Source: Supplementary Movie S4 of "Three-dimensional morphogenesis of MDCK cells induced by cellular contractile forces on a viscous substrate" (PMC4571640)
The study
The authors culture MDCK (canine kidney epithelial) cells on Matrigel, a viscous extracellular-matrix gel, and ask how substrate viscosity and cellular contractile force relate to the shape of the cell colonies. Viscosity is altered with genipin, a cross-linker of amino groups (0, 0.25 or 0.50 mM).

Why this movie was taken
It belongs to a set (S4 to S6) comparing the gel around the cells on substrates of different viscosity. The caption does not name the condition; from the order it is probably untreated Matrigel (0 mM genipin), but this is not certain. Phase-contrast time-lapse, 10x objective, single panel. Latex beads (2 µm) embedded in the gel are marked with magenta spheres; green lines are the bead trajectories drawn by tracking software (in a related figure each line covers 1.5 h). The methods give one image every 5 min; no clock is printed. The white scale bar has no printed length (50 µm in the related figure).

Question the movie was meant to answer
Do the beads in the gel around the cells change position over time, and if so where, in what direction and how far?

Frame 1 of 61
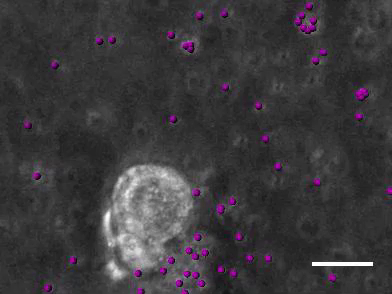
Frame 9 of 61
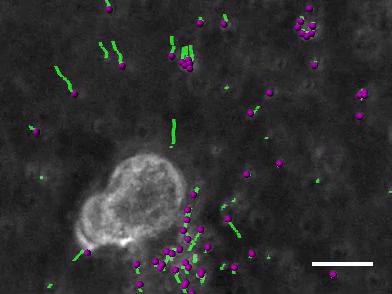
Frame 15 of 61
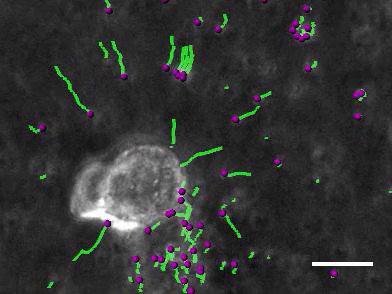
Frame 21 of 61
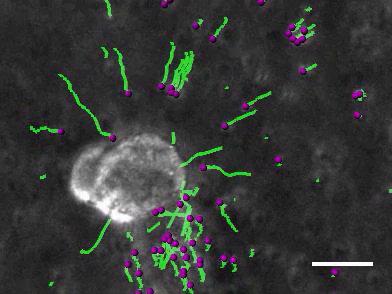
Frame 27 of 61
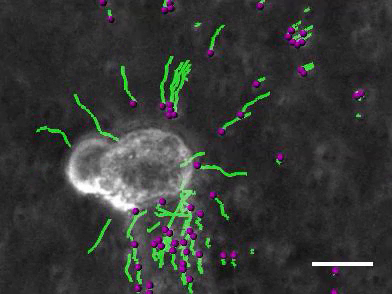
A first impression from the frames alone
A persistent lobe orbits the body by nearly half a turn, from the rear to the front, without being absorbed. Seen: the lobe starts on the trailing side, swings clockwise past the left flank and ends leading the colony. A cleft reappears each time the junction broadens. The body already moves up the field while the lobe trails, so the lobe did not set the direction at first. The strongest gel motion follows the lobe only from about frame 43. Migration is slowest around frames 32-39, while the lobe is swinging into the front. Inference: a group of cells may be carried or may crawl round the colony until it reaches the front and then take over traction, so a leader would be recruited by rotation instead of arising at the front. Alternatively, the lobe is a passive bulge dragged round by a rotating epithelium. Rotation of MDCK groups is known from other work. A lobe that circulates and changes mechanical role is not part of the background.

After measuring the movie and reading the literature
Lobe swings rear-to-front as colony turns
In one crawling clump of kidney cells a bulge swung from back to front over about five hours, in large part because the whole clump was turning; whether the bulge then led the movement was not tested.

Two tests would settle this finding and neither can be run on the film: tracking labelled nuclei, to learn whether the same cells form the lobe, and disabling the lobe, to learn whether it leads. What follows is one colony.

The description holds. A small lobe starts at the lower left of an MDCK colony moving up the field, passes the left flank and ends in front. Its direction goes from 250° to 64°, about 185° clockwise: quick until frame 17, nearly still until 33, quick to 44, then steadier. The background is stable to 0.35 px. Trail lifetimes suggest 5 min per frame, so about 5 h (inference). The lobe is indistinct around frames 11-21 and 37-42.

"Orbits the body" is misleading, because the body turns too. Texture inside it, without the lobe, turns the same way by 104-121° and pauses when the lobe does; the same measurement gives +2° in the non-rotating colony of S6. Rotation of the whole colony therefore probably accounts for much of the swing. Several results fall short of that: the texture lags the lobe throughout, most at frames 34-44 (17-29° against 59°); it lags again in S3 (36° against about 70° by eye); and in S5 it briefly disagrees with the outline. Creep, reshaping or replacement of the lobe may add to it.

Turning is common here: 5 of 6 colonies examined, in S2, S3, S4 and S5 but not S6. Two of them are in S3, under the Rho-kinase inhibitor with beads nearly still. The full sequence of rear, front and faster migration is seen only in S4.

A change of mechanical role is possible but untested. Migration slows to 0.6 px/frame at frames 37-42 and reaches about 3.4 after 49, with the lobe leading. Beads at the front then move faster than those at the upper right (3.12 against 1.43), as the first reader said. But the front was also ahead at frames 17-25 (2.15 against 1.43), when the lobe was at the flank, and bead numbers are small. Once the lobe is the front, its pull and the colony's cannot be told apart.

The source text does not mention rotation or lobes; Figures 3 and 6 do not show them; Supplementary Figure 1 could not be opened. The nearest paper read, PMC12714399, reports rotating MDCK cysts that become invasive with larger matrix deformation, and PMC9943890 reports rotation of free epithelial colonies. This is a new case of a known behaviour; only the lobe's rear-to-front sequence, seen once, is left as new.

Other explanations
1) Lobe crawls actively round the body. For: lobe outruns texture, most at frames 34-44. Against: the body turns the same way, clearly at 1-17. About 15% as main cause, 40% as a contribution.
2) Different lobes in succession. For: indistinct at 11-21 and 37-42. Against: smooth angle, similar size either side. About 15%.
3) Artefact of stage, display or segmentation. Against: drift 0.35 px or less, S6 null +2°, visible by eye. Under 3%.
4) Lobe recruited as leader by rotation. For: migration roughly doubles once it leads; lobe sector is the faster sector after 43. Against: front gel already moved and the colony already travelled this way with the lobe behind. About 15%; n=1.
5) Colony aligns its long axis with travel or gel tension, the lobe being its narrow end. For: elongated along its path at the end. Not separable from 4; about 30%, and compatible with co-rotation.

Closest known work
Nearest: PMC12714399 (passages opened): MDCK cysts with matrix deformation measured; cysts rotate or stay still, then after HGF about 60% move to an invasive mode with higher deformation rate. Same: MDCK, rotation against directed movement, gel readout. Differs: HGF-triggered, microfluidic device; no lobe carried from rear to front in the passages read.
PMC9943890 (passages opened): free T84 colonies rotate in either sense; cites rotating MDCK aggregates and patches. Differs: cell line; no lobe tracking in the passages read.
PMC5382290 (abstract snippet only): border-cell clusters have rotating and running modes.
PMC3538193 (acinar rotation): not available, known only from its citation in a check.
Left as new: only the sequence in one colony, a lobe going from rear to front with a stall and then faster migration.

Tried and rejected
First segmentation leaked into the gel trail; replaced by a check. The 2° texture search (-142°) was replaced by a 1° search with a null, which lowered the total to -121° or -104°. Sector means mixed distances and mislinks; replaced by distance-matched medians. A trade-off between rotation and migration was rejected: 34-44 is slow with fast turning, but 1-17 and 49-61 combine turning with travel. An earlier wording, that the gel claim was simply unsupported and that rotation does not need strong gel pulling, was withdrawn: the first ignored the upper-right sector, the second rests on two colonies in one drug movie.

